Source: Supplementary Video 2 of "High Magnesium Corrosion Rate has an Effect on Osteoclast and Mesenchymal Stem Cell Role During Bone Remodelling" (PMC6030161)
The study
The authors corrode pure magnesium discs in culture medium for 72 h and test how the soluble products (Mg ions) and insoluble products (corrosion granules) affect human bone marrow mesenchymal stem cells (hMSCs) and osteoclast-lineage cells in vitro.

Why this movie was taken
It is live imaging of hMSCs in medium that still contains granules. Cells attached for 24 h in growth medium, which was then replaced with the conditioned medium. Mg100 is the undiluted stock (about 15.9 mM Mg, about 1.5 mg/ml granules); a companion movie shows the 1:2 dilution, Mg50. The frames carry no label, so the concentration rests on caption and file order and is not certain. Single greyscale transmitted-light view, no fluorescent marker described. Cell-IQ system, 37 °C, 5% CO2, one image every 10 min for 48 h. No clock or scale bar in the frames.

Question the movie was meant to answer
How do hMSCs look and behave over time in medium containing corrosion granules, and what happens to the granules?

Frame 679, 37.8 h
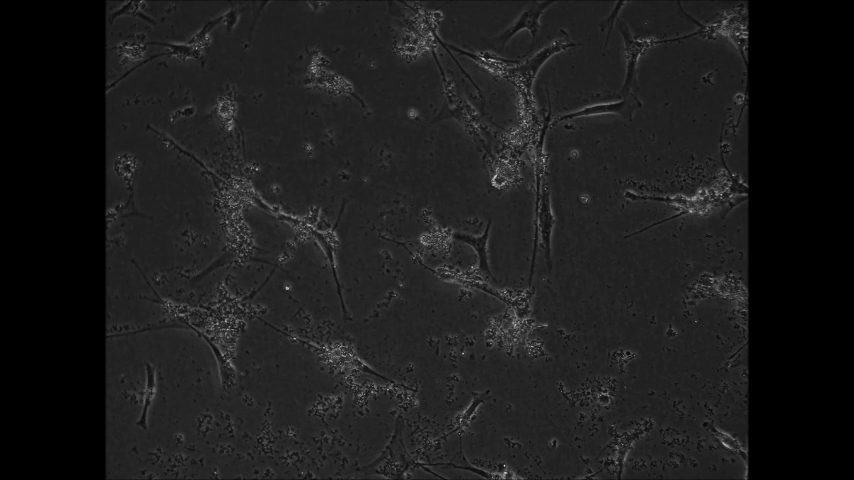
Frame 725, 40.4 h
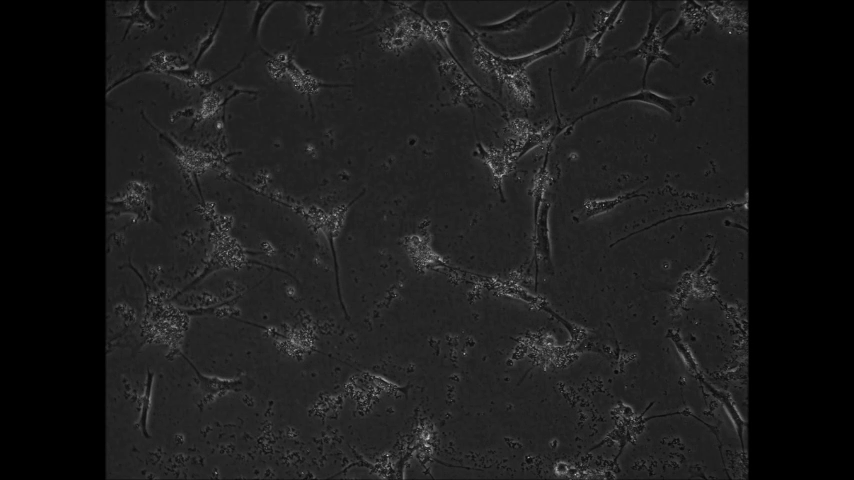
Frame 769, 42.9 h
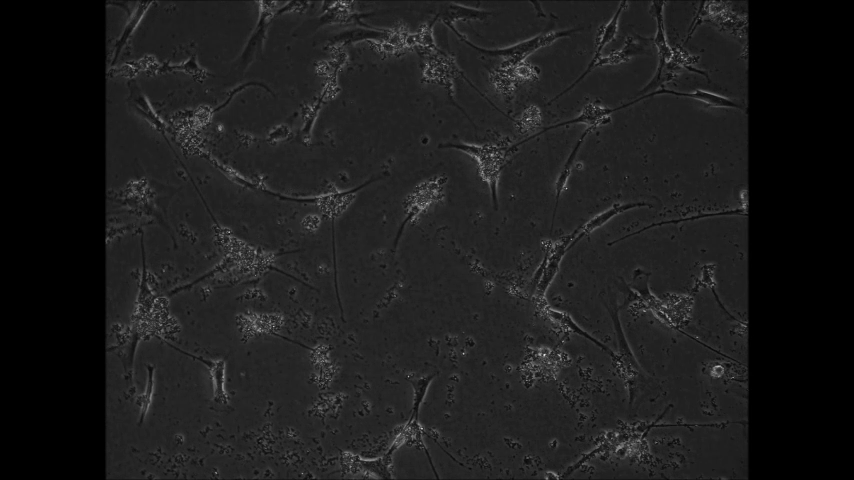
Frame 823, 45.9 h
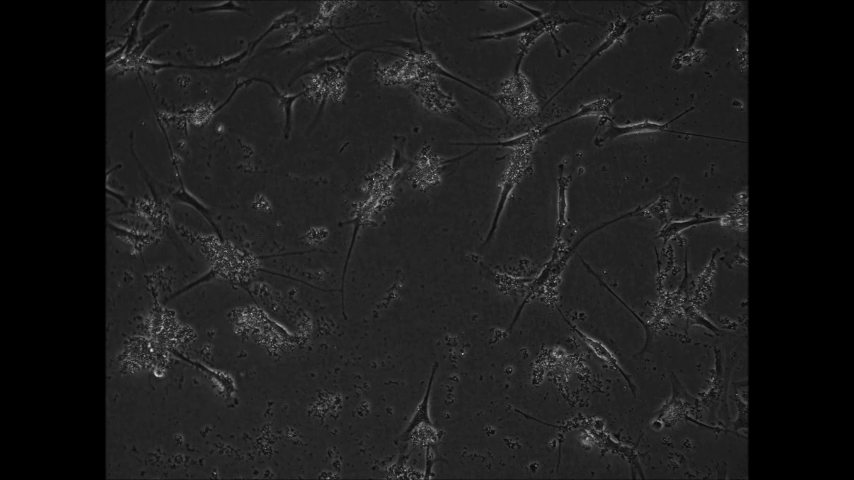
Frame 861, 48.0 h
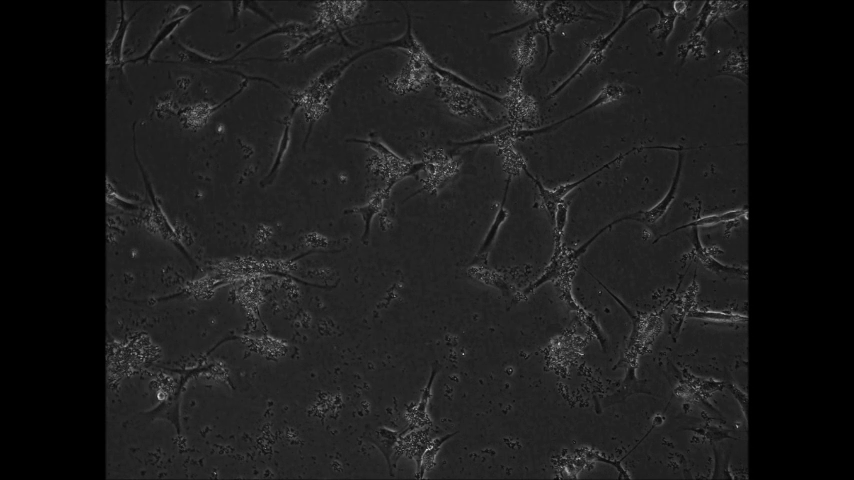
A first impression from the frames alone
A rounding cell keeps a thin thread to its old anchor, and a spindle re-extends along the same line. Seen: the strand is elongated at 40.4 h. At 41.1 h its upper cell is a bright ball, and one very thin straight thread still runs up to the strand above. By 42.5-42.9 h a process and then a spindle lie along about that line, and at 43.9 h the spindle still points at the same anchor. The notes call this a probable division but do not mention the thread. Established: mitotic cells often keep retraction fibres that guide spindle orientation and daughter re-spreading. Inference: the fibre preserved the strand's geometry through division, so a tensed network under granule load could rebuild itself after its members divide.

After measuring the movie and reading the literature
Dividing stem cell respreads along its leftover thread
A bone marrow stem cell that rounded up, apparently to divide, stayed tied to its neighbour by a thin leftover thread, and although the middle of the thread faded from view for about half an hour, one daughter stretched out again roughly along its line.

What could not be tested comes first. There is no chromosome, membrane or actin label, no cutting of the thread and no granule-free movie, so mitosis is inferred and guidance is untested. Two measurements went against the first reader: the thread is not visibly continuous throughout, and the rebuilt link does not last.

What is seen. Two stem cells lie side by side in a vertical strand; the left one's upper process crosses the horizontal strand above. At frames 733-739 its body draws into a bright ball while that process thins to a straight thread still reaching the neighbour. Its contrast exceeds every background path tested, and drift or splicing do not explain it. At 743-745 there are two stacked bright bodies, then two cells. The upper one extends, becomes a spindle and by 787 points at the same neighbour.

What was missed. For three to four images the mid-span is no better than background. A stub stays on the neighbour, while the lower end shortens and carries debris towards the ball; the daughter's process then meets the stub end to end. Breakage and rejoining, or thinning below detection, cannot be separated at one image per 10 min. The anchor moved about 37 px with the neighbour over a still dish.

How far it generalises. I recognised five tethered rounding cells in the two movies: two re-extended along the thread, this one and one in Mg50 whose thread is above background before and after division but weak in places between. Three did not clearly do so. Two probable divisions here without a clear thread spread on new axes, yet a Mg50 pair without a visible thread still spread in line beside a neighbour. Guidance is thus possible, about even odds, and not shown. The claim of a tensed, granule-loaded network that rebuilds itself is not supported: the daughter left its lower partner within about an hour of re-bridging and the upper by about 45 h.

Source and literature. The passages read mention thin, long processes and aggregates, not divisions; Fig 4 stills fall at 0, 24 and 48 h and Fig 5 is TEM. The nearest opened paper already shows retraction fibres as shape memory, respreading along them and their severing (PMC7614879). Left as new is one instance of a moving, neighbour-held stub that is rejoined.

Verdict: a well-seen example of a known behaviour. Faster imaging with membrane and histone labels, then cutting the thread, would decide whether it instructs the daughter.

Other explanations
Seen or untested is marked for each; (a) and (b) are alternatives within the division account.
(a) The thread broke and the daughter re-joined by ordinary protrusion, the stub not instructive. About 35%. For: gap at 745-751, debris moved towards the cell. Against: new process meets the stub end to end. Untested: cutting.
(b) The thread thinned below detection but stayed whole. About 30%. For: quick re-bridging on the same line; radial glial fibres thin to near invisibility in mitosis (PMC5290330); weak stretches also occur in the Mg50 thread. Against: debris displacement suggests a free end. Untested: membrane label.
(c) The upper stub is a process of the anchor cell. About 10%. For: the stub darkens by 755. Against: continuous in time with the parent's thread at 733-739.
(d) Rounding without division. About 7%. Against: two bodies at 743-745, extra cell from 755. Untested: chromosomes.
(e) Drift, splice or compression. <3%. Against: checks.

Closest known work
Nearest, opened: PMC7614879 (passages). Same: cells round, stay tied by retraction fibres, daughters respread along them, and fibres can be severed. Differs: MCF10A epithelial cells, many fibres to substrate; here one long thread to a moving neighbour in hMSCs. What is left as new: only the moving neighbour as anchor and a gapped thread whose stub is rejoined, n = 1.
PMC5290330 (passages): radial glia keep a basal fibre that thins in mitosis; neuroepithelial cells retract and regrow theirs. Differs: tissue and cell type.
PMC10104879 (passages): mitotic cells weaken matrix and strengthen cell-cell adhesion. Fits the neighbour anchor; no such thread in the passages read.
PMC7619237 (passages): elongated mesenchymal-like cells can keep interphase shape through mitosis. Differs: here the soma rounds fully.
PMC7521479, PMC4910015 (abstracts only): spindle orientation from interphase axis, adhesion, retraction fibres.

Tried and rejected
Template matching of the dark piece at the anchor failed (0.45-0.60, jumping positions), so anchor motion rests on positions read by eye. The bright-mask axis was too noisy to give a division angle. Whole-thread gap length was not decisive (9-12 px against 7-20 px in nulls), hence the mid-span test; its gap segments are shorter (13-20 px) than those at 733-739 (28-36 px), so their nulls are wider (95th percentile 4.2-5.2) and a faint thread would be missed. The transient-bright detector ranked this event 3rd, but many other hits were granule clusters; I viewed its top hits, not all, so 2 of 5 is a count of recognised cases and not a rate.

